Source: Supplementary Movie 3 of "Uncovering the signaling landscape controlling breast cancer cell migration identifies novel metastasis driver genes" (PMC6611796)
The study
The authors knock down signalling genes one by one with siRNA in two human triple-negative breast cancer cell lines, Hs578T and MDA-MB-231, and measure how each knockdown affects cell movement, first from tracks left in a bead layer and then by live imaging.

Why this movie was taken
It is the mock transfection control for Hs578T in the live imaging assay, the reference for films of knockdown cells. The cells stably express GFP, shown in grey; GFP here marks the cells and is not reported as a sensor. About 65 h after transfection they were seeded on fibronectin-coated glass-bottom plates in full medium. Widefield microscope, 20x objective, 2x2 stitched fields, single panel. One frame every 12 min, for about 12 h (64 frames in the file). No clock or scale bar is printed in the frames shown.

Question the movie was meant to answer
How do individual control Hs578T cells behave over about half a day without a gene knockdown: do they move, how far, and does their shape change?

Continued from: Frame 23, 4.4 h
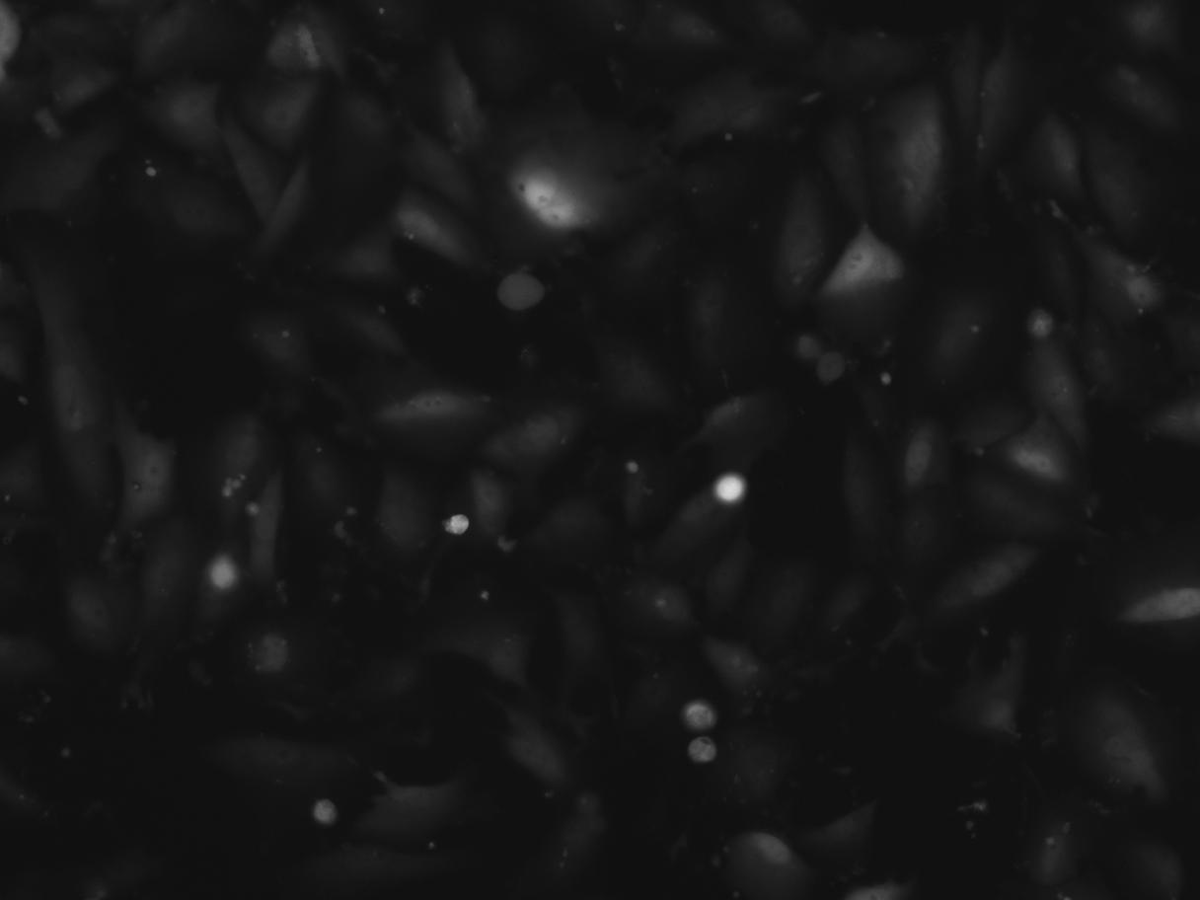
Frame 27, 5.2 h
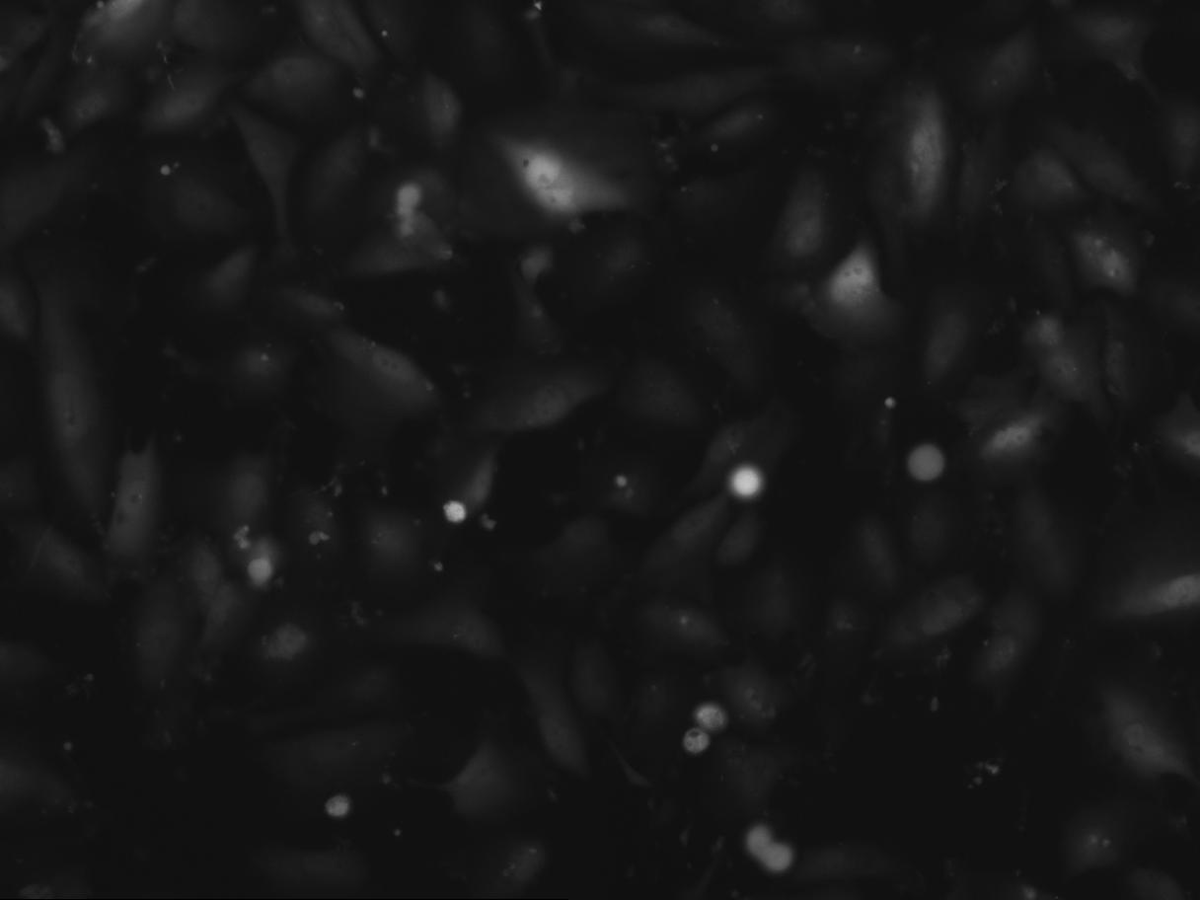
Division dominates this interval, and the sisters often re-adhere at different rates. The pale oval flagged at 4.4 h rounds, lengthens along one axis by 4.8 h, as expected for anaphase, and by 5.0–5.2 h becomes a small round body above a flattened, elongating sister. A spread cell near the lower edge becomes a sphere by 4.6 h, holds that shape through 5.0 h and is two touching bodies at 5.2 h. Beside the large bright cell, a spindle also rounds within 12 min, then bulges on one side and becomes lobed above a flattened area, probably cleavage with one half respreading first. On the left, the daughter that stayed round after the 3.6 h division flattens at last, between 4.8 and 5.0 h; a neighbour rounds at 4.8 h and is uneven by 5.2 h, perhaps dividing. Another spindle, on the right, is a sphere by 5.2 h, a new candidate.

The former lens-shaped migrant has stalled: it pulls in corners and re-forms them with little net travel, as if its front has lost its bias. The large bright cell instead draws out two opposed tips almost in place. The brightest compact cell is still round, and the two mottled cells now touch without spreading, consistent with weak adhesion.

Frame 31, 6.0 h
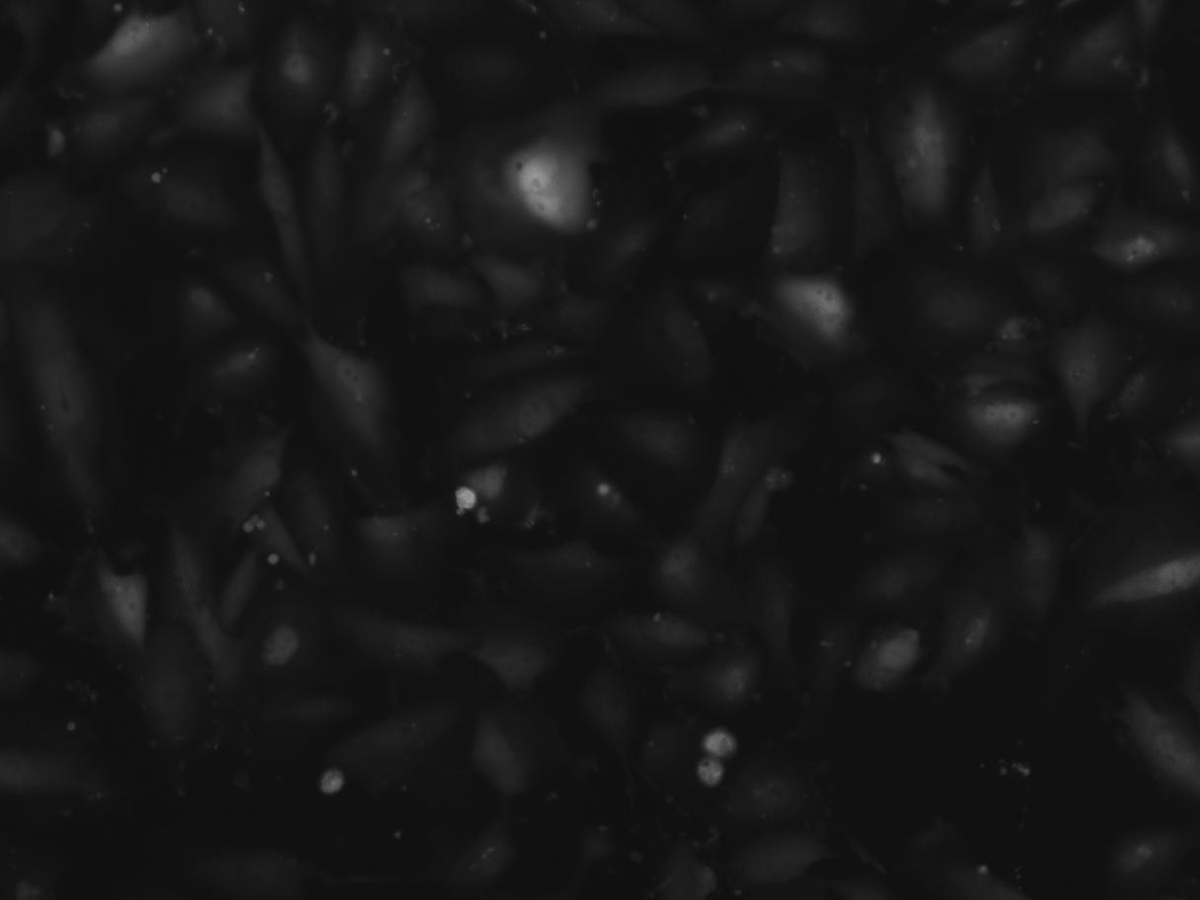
The control population loses cells in this interval while continuing to divide. The brightest compact cell keeps its intense round form at 5.2 h, but within 12 min only a faint, grainy body remains at its site. Membrane rupture, letting cytosolic GFP escape, would explain so abrupt a loss with a remnant left behind; detachment is less likely but possible. Its long rounding, which I read as weak adhesion or arrest, now looks more like the prelude to death. The small body at right that shrank from a slender cell at about 1.4 h and never respread also crumbles into grains by 5.4 h, so probably dies.

The right-hand sphere becomes two bodies at 5.6 h, which flatten by 5.8 h and are elongated by 6.0 h, confirming mitosis. The paired daughters near the lower edge also respread, mostly within 12 min. Beside the large bright cell, one daughter instead stays a pear-shaped sphere until 5.6 h while its sister is already flat. The uneven round cell on the left becomes a cluster of blebs at 5.4 h, and by 5.8 h two slender cells flank the remains, probably its daughters.

The large bright cell holds its tapered end until 5.8 h, then retracts it in one interval, leaving specks at its former margin. Adhesion failure under myosin tension fits this recoil. The former migrant reorients and shifts most of its now shorter length, suggesting that it is regaining a front. The mottled pair drifts together without spreading.

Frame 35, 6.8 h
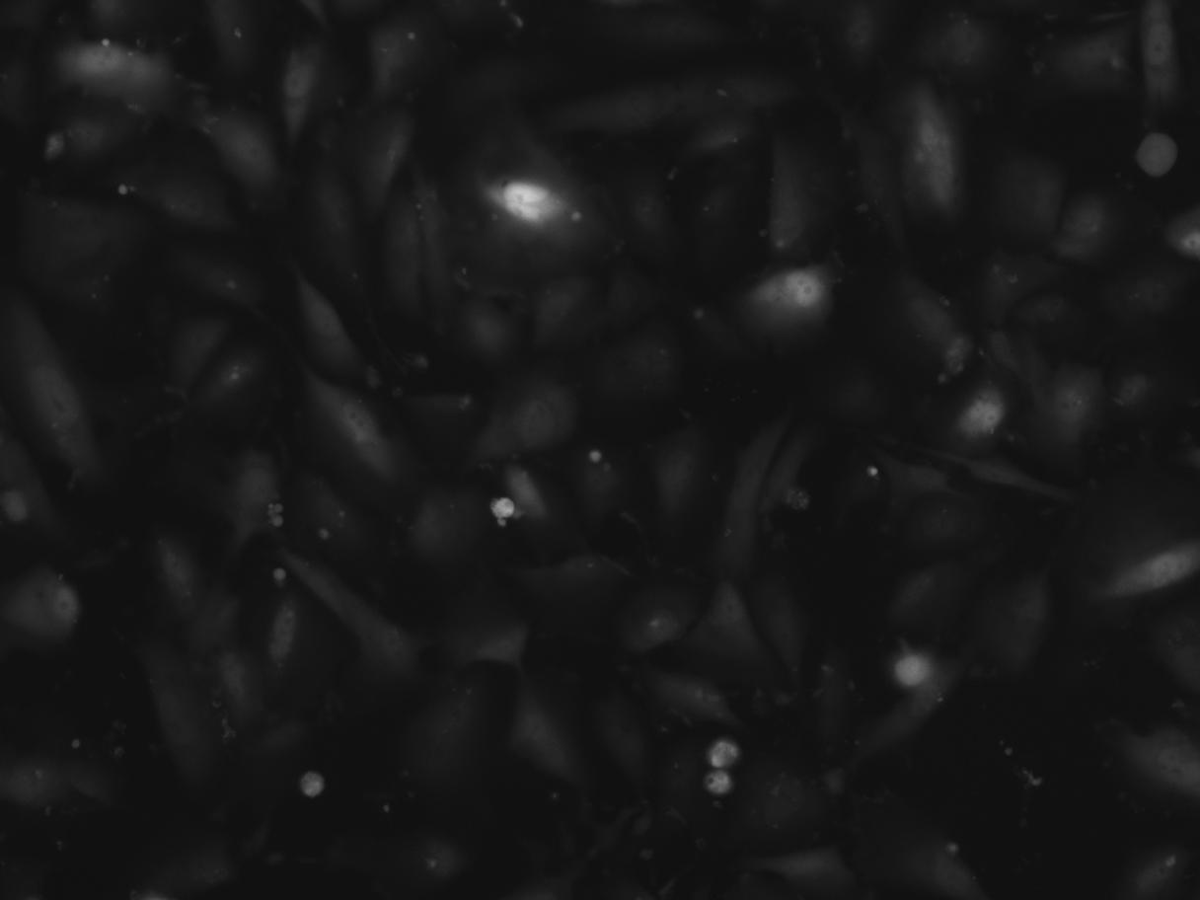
The control cells keep leaving the spread state for mitosis while others reshape or migrate. The large oval cell at lower right rounds within 12 min and remains a sphere through 6.8 h; probably it is aligning chromosomes inside a stiffened cortex, but no division is visible yet. Its slim neighbour takes the chance to extend: it pushes a process into the vacated gap at 6.2 h, the tip fans out by 6.4 h, and the body follows to make a long spindle beneath the sphere. A dimmer sphere appears near the upper right only at 6.8 h, another candidate.

The triangular cell at the left loses its pointed corner by 6.2 h, then broadens as it travels about a body length, consistent with tail release feeding a new front. In contrast, the large bright cell narrows steadily into a two-tipped lens almost in place, brightening as its cytoplasm thickens, and the former migrant shifts about half its length while corners come and go.

A bright round body with small satellites, possibly a dying cell, shifts alongside a small cell that elongates. Their matched movement suggests carriage or pushing rather than independent crawling. The mottled pair remains round.

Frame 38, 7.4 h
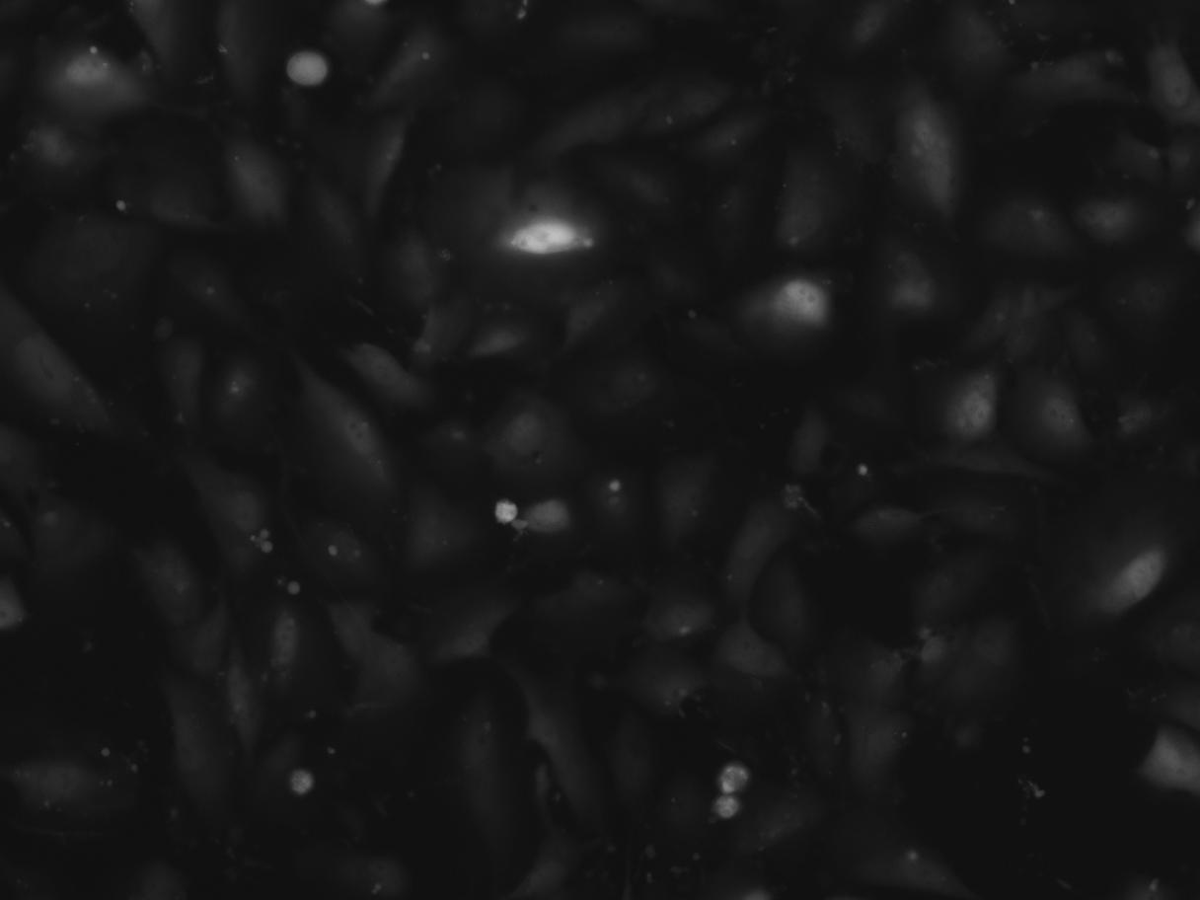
The control cells complete two mitoses and start another while tail retraction reshapes several neighbours. The upper-right sphere holds through 7.0 h, is two bodies at 7.2 h and has lost its paired rounded form by 7.4 h, presumably by respreading. Near the upper left, a spindle shortens, then becomes a sphere by 7.4 h, a new mitotic candidate. The lower-right sphere gives way at 7.0 h to a smaller bright body with blebs; by 7.2 h this is a small round body joined by a neck to a newly spread cell, and at 7.4 h it dims as it flattens. A blebbing division with one daughter respreading first fits better than fragmentation, although the cleavage itself falls between frames.

The long spindle left of centre pulls in its thin process, mostly after 7.2 h, and broadens, as expected when myosin contraction releases rear adhesions. The brightest lens-shaped cell now shifts about half its length, whereas the former migrant mainly re-forms its edges.

The small cell beside the bright round body widens and pulls away while that body stays put, so my carriage reading weakens: the small cell probably crawls itself, perhaps still tethered by debris.

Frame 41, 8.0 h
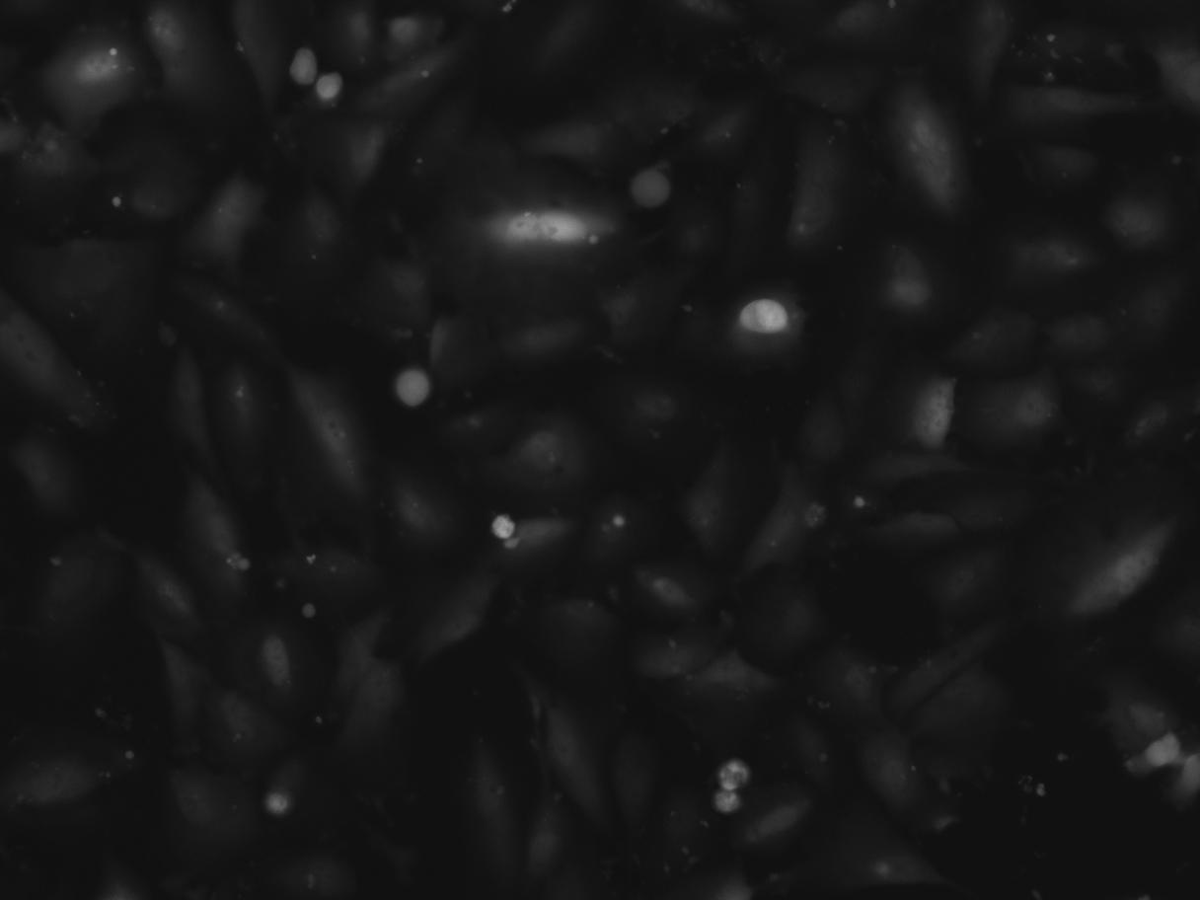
The control cells again commit to division in several places. The upper-left sphere holds its shape through 7.8 h and is two bodies at 8.0 h, so it was mitotic. At the right edge, a cornered cell becomes a sphere by 7.6 h, then gives way to separate bright, irregular bodies at 8.0 h, probably daughters already respreading. At lower right, a slender spread cell replaces the last round body at 7.6 h, supporting the reading that the sphere there divided. The short spindle left of centre retracts into a dome and then a sphere by 7.8 h, and a dimmer sphere appears just right of the brightest lens-shaped cell; neither has divided yet.

The former migrant narrows into a lens by 7.6 h, shifts roughly half its length, then abruptly shortens into a bright oval at 8.0 h. Its motility may be giving way to mitotic rounding, though contraction after adhesion release would look similar.

The brightest lens lengthens nearly in place, while the bright cell at far right draws into a long spindle, probably by protrusion against retained adhesions. The mottled pair stays round and still does not spread.

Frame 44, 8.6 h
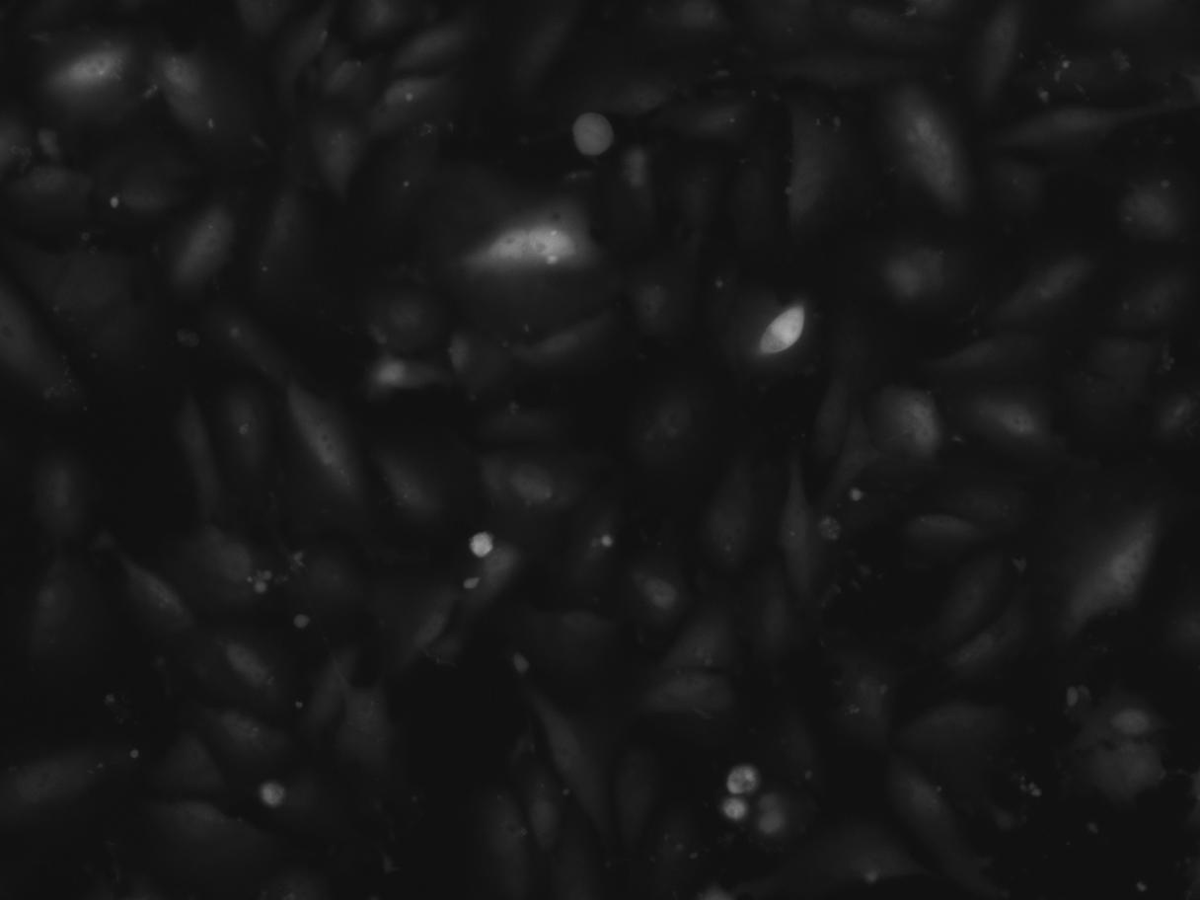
The control cells clear most of their pending mitoses, but sisters often re-adhere at different rates. The upper-left daughters are already irregular and flattening at 8.2 h, and are hard to tell from their neighbours by 8.6 h. The dimmer sphere beside the brightest lens splits into two bodies at 8.2 h; by 8.4 h one thick rounded daughter lies on or beside a flat one. The sphere left of centre stays round at 8.2 h, becomes lumpy at 8.4 h, and at 8.6 h is a bright thick body next to a flattened one, probably a slow and a fast daughter. A spindle beside the mottled pair shortens to an oval, is spherical at 8.4 h and shows two small bodies within a flattened halo at 8.6 h, so it too probably divided.

The former migrant re-extends two opposed tips and becomes a lens, shifting about half its length, so my suggestion of mitotic rounding was wrong: its shortening was a reversible contraction.

Another spread cell becomes a sphere at 8.6 h, a new candidate. The bright round body and its small neighbour again shift the same way, which revives the idea of tethering.

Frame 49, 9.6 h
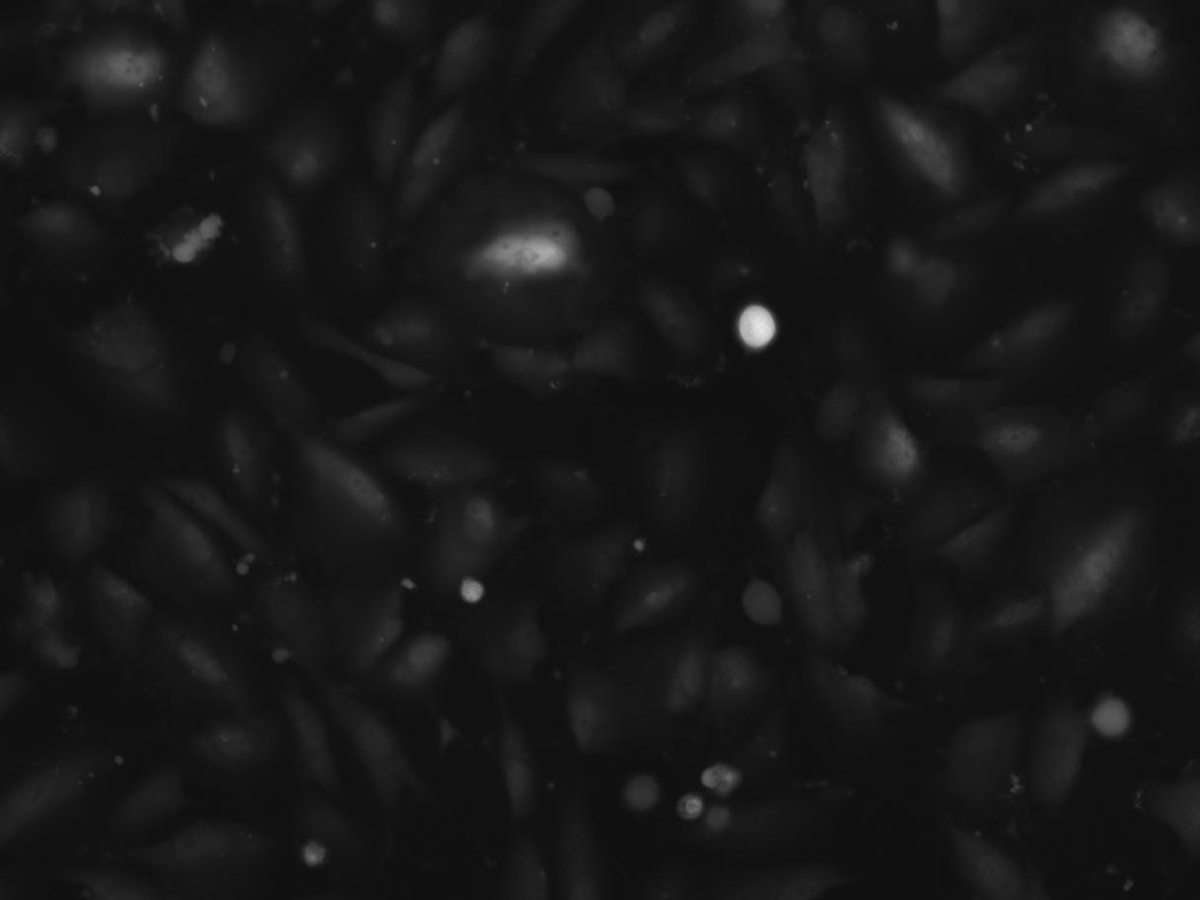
The control cells complete three more divisions while a former migrant rounds up. The upper-centre sphere cleaves at 8.8 h and both daughters are flat by 9.0 h. The upper-left oval cell rounds at 9.0 h, pairs at 9.4 h and is ragged at 9.6 h, as expected if blebs or ruffles accompany re-adhesion. At the left edge, a sphere gives way to two irregular bodies at 9.6 h. Slow sisters from earlier divisions behave differently: the one left of centre stays round to about 9.2 h and then spreads into a second slender cell by 9.6 h, while the one beside the brightest lens is still rounded at 9.6 h.

The former migrant pivots as a lens until 9.0 h, pulls in one end to become a teardrop, then becomes an intense sphere only at 9.6 h. Mitotic entry is likely, but its earlier shortening reversed, so division must decide. Spheres at lower right, below centre and beside the mottled pair are also candidates; the one below centre keeps a thin strand, probably a retraction fibre.

The bright round body follows its crawling neighbour until about 9.2 h, then lags as the cell separates, consistent with a tether that lets go. The mottled pair still has not spread.

